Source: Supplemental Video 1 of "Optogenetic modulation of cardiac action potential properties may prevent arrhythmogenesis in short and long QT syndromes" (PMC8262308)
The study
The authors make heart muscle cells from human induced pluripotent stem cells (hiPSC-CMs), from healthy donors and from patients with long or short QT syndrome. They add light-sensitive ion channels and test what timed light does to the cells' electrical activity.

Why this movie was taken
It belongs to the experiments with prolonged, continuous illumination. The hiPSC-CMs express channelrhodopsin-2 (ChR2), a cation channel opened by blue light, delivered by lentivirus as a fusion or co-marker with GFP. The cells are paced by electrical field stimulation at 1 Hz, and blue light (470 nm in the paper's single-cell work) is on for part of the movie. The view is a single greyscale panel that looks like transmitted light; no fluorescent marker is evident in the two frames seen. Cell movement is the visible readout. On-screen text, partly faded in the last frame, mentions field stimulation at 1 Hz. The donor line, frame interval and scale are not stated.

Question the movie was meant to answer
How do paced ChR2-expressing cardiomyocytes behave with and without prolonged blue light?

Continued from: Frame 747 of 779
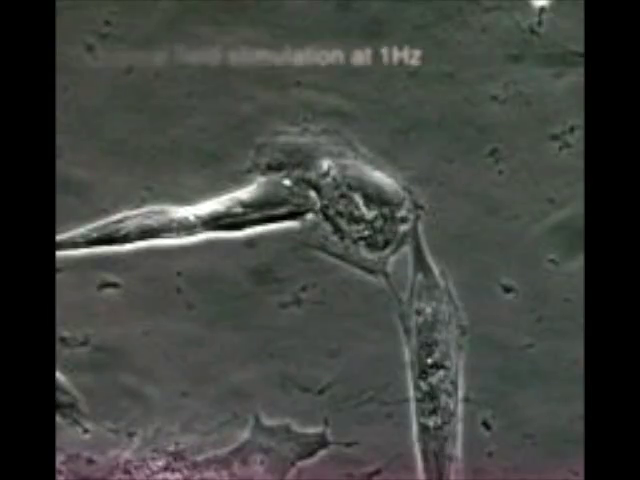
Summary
In paced cardiomyocytes generally, each field pulse opens sodium and then L-type calcium channels; calcium release shortens the myofilaments, and repolarization and calcium removal restore rest. ChR2 adds a cation current reversing near 0 mV that sustained light can use to hold the membrane depolarized, keeping sodium channels inactivated.

This movie follows a small attached chain: a tapering bundle, a granular body and a flatter process. Before light (frames 1-247), the body contracts ten times, once every 24 frames, by one or two percent of its length, pulling its bundle side toward a firmly held far edge. If the stated 1 Hz sets this rhythm, playback is about 24 frames per second. Blue light comes on near frame 249 and lasts about 10 s. One contraction starts at light onset, peaks near frame 261, relaxes with a slow tail and is followed by silence: nine expected beats are missing, with no contracture. After lamp-off (frame 487) the cells rest about one more second, then contract ten more times from frame 513, every 24 frames, with comparable size.

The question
The movie answers it clearly at the level of movement. Regular paced beating (frames 1-247) stops under prolonged blue light after one contraction (frames 249-290), stays absent to frame 485, and returns from frame 513. The first beat after light peaks at frame 521, twelve intervals after the last beat before it, so the pulses probably continued throughout and failed to evoke contraction. Lower contrast does not explain the silence, because the light-onset contraction was plain in the same illumination.

Voltage is not shown. Clamping by ChR2 at a depolarized level is the likely cause, but stillness alone does not reveal it: in the paper's companion movie, cells with the anion channel ACR2 also stop beating under light and recover. Nor does this movie include cells without an opsin, so an effect of light itself is not excluded here. In rabbit cardiomyocytes with another light-gated channel, GtACR1, sustained light held the membrane near -21 mV, prevented paced action potentials and began with one small contraction (PMC6304430), which shows that depolarization can produce this sequence.

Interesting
1. One contraction accompanies light onset (frames 249-290). It starts when the next pulse was due, peaks about four frames later than expected and relaxes with a slow tail of nearly a second. It could be a paced beat prolonged by ChR2 current or a light-fired action potential. I am confident of the contraction, not of its trigger. Switching the light on at different delays after the pulse, with voltage recorded, would separate these.

2. The contraction due just after lamp-off (near frame 490) is missing, and the next one is full-sized (frames 513-533). ChR2 should close in tens of milliseconds, so the first pulse probably met sodium channels still recovering. Confidence is moderate. Varying the gap between lamp-off and the next pulse would give the recovery time.

3. The body holds near its resting position through about 10 s of light. If the membrane is depolarized, inactivated L-type channels, SERCA and the sodium-calcium exchanger must still keep calcium low. I am fairly confident of the position; the mechanism is a guess. Voltage and calcium recording with indicators not excited by blue light would test it.

4. Body and process contract within about a tenth of a second of each other, the process slightly first and in opposite directions, while the spread cell never moves. A shared field pulse or electrical coupling could explain the timing, and the spread cell is probably non-muscle. Connexin-43 and troponin staining, plus illuminating one cell alone, would separate these.

